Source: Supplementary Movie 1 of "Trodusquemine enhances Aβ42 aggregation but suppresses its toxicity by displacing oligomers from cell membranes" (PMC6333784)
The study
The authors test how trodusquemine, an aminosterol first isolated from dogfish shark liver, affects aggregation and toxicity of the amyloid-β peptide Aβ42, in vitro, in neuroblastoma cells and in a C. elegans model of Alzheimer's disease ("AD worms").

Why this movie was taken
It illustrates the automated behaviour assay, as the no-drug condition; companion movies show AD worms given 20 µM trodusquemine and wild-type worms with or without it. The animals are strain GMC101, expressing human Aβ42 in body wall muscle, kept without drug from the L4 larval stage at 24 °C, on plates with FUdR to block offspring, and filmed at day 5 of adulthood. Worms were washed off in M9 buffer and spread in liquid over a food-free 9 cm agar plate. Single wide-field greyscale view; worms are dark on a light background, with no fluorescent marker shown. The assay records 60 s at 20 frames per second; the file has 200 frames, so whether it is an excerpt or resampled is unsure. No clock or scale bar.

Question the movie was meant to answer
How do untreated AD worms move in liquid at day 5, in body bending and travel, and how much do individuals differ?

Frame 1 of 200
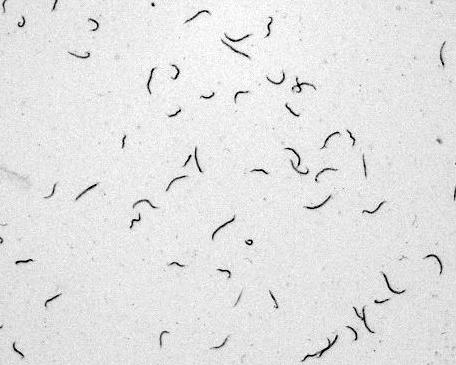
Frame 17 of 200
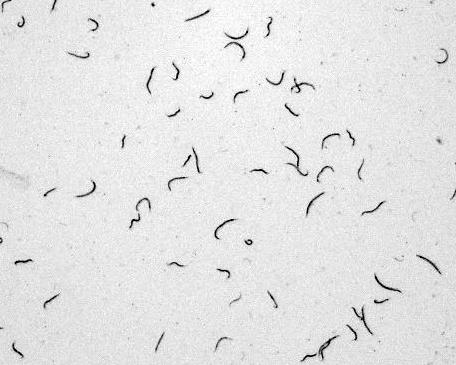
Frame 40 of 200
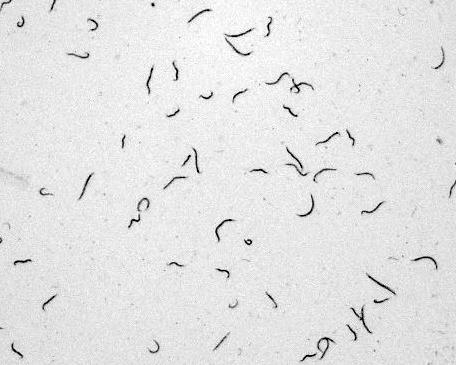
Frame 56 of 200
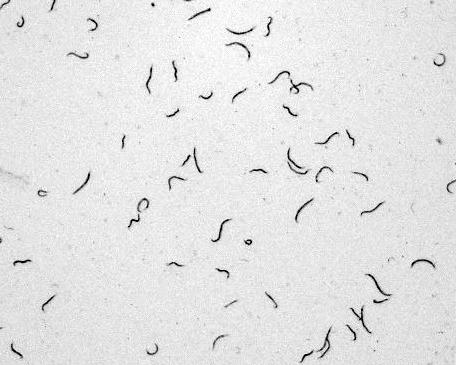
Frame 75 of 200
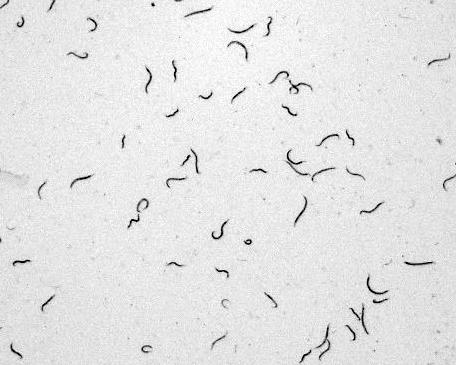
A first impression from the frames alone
Tiny swimmers, probably larvae, move among the day-5 adults and out-travel them for their size. Seen: two faint bodies, by eye about a quarter to a third of the length of the adult swimmer nearby, have a different arc or S shape in nearly every sampled frame. One moves steadily away from the far lower right swimmer and the other steadily toward the top of the field, each covering roughly one adult body length, or about four of its own. Fluid drift is unlikely, because short still worms nearby keep their places and the two go in different directions. Established: FUdR is used to block offspring, but a few larvae can escape. Inference: these are probably young larvae that hatched despite FUdR or were carried over. They would have had much less time to accumulate Aβ42 damage. The notes do not identify them. If the automated tracker counts them, they would inflate the motile fraction, and the number could differ between treatments.

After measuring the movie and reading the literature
Tiny, probably larval worms swim among ageing adults
Among slow, ageing worms made to produce a human Alzheimer's peptide, five of eight tiny moving bodies in one film beat about twice as fast as the adults, and two of them travelled over three of their own body lengths; they are probably young larvae, though no anatomy is visible.

First, what could not be tested. The film resolves no gonad or vulva, so larval stage is inferred; there is one movie per condition; and whether the authors' tracker counted these animals is unknown.

What is seen: among mostly still day-5 Aβ42 adults there are eight faint moving bodies, and five of the eight beat at 0.085-0.100 cycles per frame. Nine travelling adults beat at 0.022-0.065. The other three candidates are slower or irregular, and one of those is probably a drifting speck. The two bodies the first reader named are among the five. They are 12-13 px long against 25-40 px for travelling adults. The upper one bends about 20 times in 200 frames, with 90% of its signal in one peak, far from its neighbours' rhythm, so it is not rocked debris.

The travel claim must be narrowed. Two of seven cover more than three of their own lengths; the other five cover 1.5-2.7, against 0.36-1.36 for nine adults. In plain distance only one exceeds the fastest adult, one equals it, and five fall below the adult median. The reader's argument against drift fails: most suspended specks slide left by about 5-36 px. The lower animal also goes mainly left, so much of its travel may be current. Three of seven move across or against the drift and are clearly self-propelled.

Young larvae that escaped FUdR is the best reading, about 80%, from size, thinness and beat. Pauses in two of them fit young L1s, which cannot hold the swimming rhythm (PMC10939432). FUdR stops larval development (PMC7343439). That less Aβ42 explains their vigour is untested; wild-type adults here have a median beat of only 0.040-0.043 per frame, so youth and size may be enough.

Small swimmers recur in the treated Aβ42 movie (five), but there they do not clearly out-travel adults for size, and their beat estimates disagree between two methods. The same filter finds none in two wild-type movies and recovers all pasted-in swimmers, but it misses slow larvae, and one 16-18 px wild-type animal lies just outside it. A strain difference is a lead only.

The paper's Methods and Fig. 5 report no larvae or size filter. Supplementary Figs 12 and 14 were read only as legends. Mixed stages are known to trouble size-based tracking (PMC2373883). What remains new is the unreported presence of small swimmers in these two movies: useful quality control, ordinary biology.

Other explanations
Debris rocked by neighbours: under 2% for the five regular bodies. T1 beats at 0.100/frame; nearby large swimmers at 0.035-0.037, no travelling adult above 0.065.
Passive drift: rejected for T1, T3, T4 by direction; may explain much of the net travel of T2, T6, T7; T8 is probably mostly drift. It does not explain the bending.
Adults end-on or out of focus: about 2%; length stays near 12-13 px while the in-plane bend alternates for 200 frames.
Stunted adults or males: about 8%; they would have to be a third of normal length and very thin.
Another small nematode: about 5%; anatomy unresolved.
Cause of vigour: youth and small size (favoured, inferred) versus less Aβ42 (untested; needs staged wild-type and GMC101 larvae side by side).

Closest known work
Nearest: PMC10939432 (opened). L1 larvae swim with adult-like postures; young L1s break rhythm, late L1s sustain it. Same: tiny animals swimming rhythmically, some intermittently. Differs: staged wild type, no Aβ or FUdR.
PMC7343439 (opened): FUdR stops larval development and keeps aged cultures progeny-free. Differs: no leftover larvae filmed swimming in the passages read.
PMC2373883 (opened): size-based worm tracking is likely to be degraded by mixed stages. A different tracker.
PMC3519830 (opened, passages): the Aβ1-42 strain paper; adult paralysis, no larval swimming in those passages.
PMC8019828, PMC8249941 (opened): no tracker filter found.
Left as new: only the presence of these unreported small swimmers in this paper's two AD movies.

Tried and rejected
Neighbour-driven rocking: rejected by frequency. Drift: rejected for 3 of 7, kept as possible for T2, T6, T7. Low contrast hiding larvae in wild-type movies: 4 of 4 contrast-scaled injected swimmers recovered in each, but only moving ones in empty spots; still or overlapped larvae were not tested. Fixed-threshold length list: unreliable, faint bodies fragment and static dust enters. Treated-movie beats: 0.052-0.100 with peak share 0.30-0.60 in a check, but 0.022, 0.041 and 0.062 for three of the same animals in a check, so my earlier 'slower' is withdrawn. Wild-type objects of 16-24 px beat at about 0.02-0.06 and are of unknown stage; not counted as larvae. Inflated motile fraction: not testable, tracker cut-off unknown and the candidates have 0.08-0.22 of adult contrast.

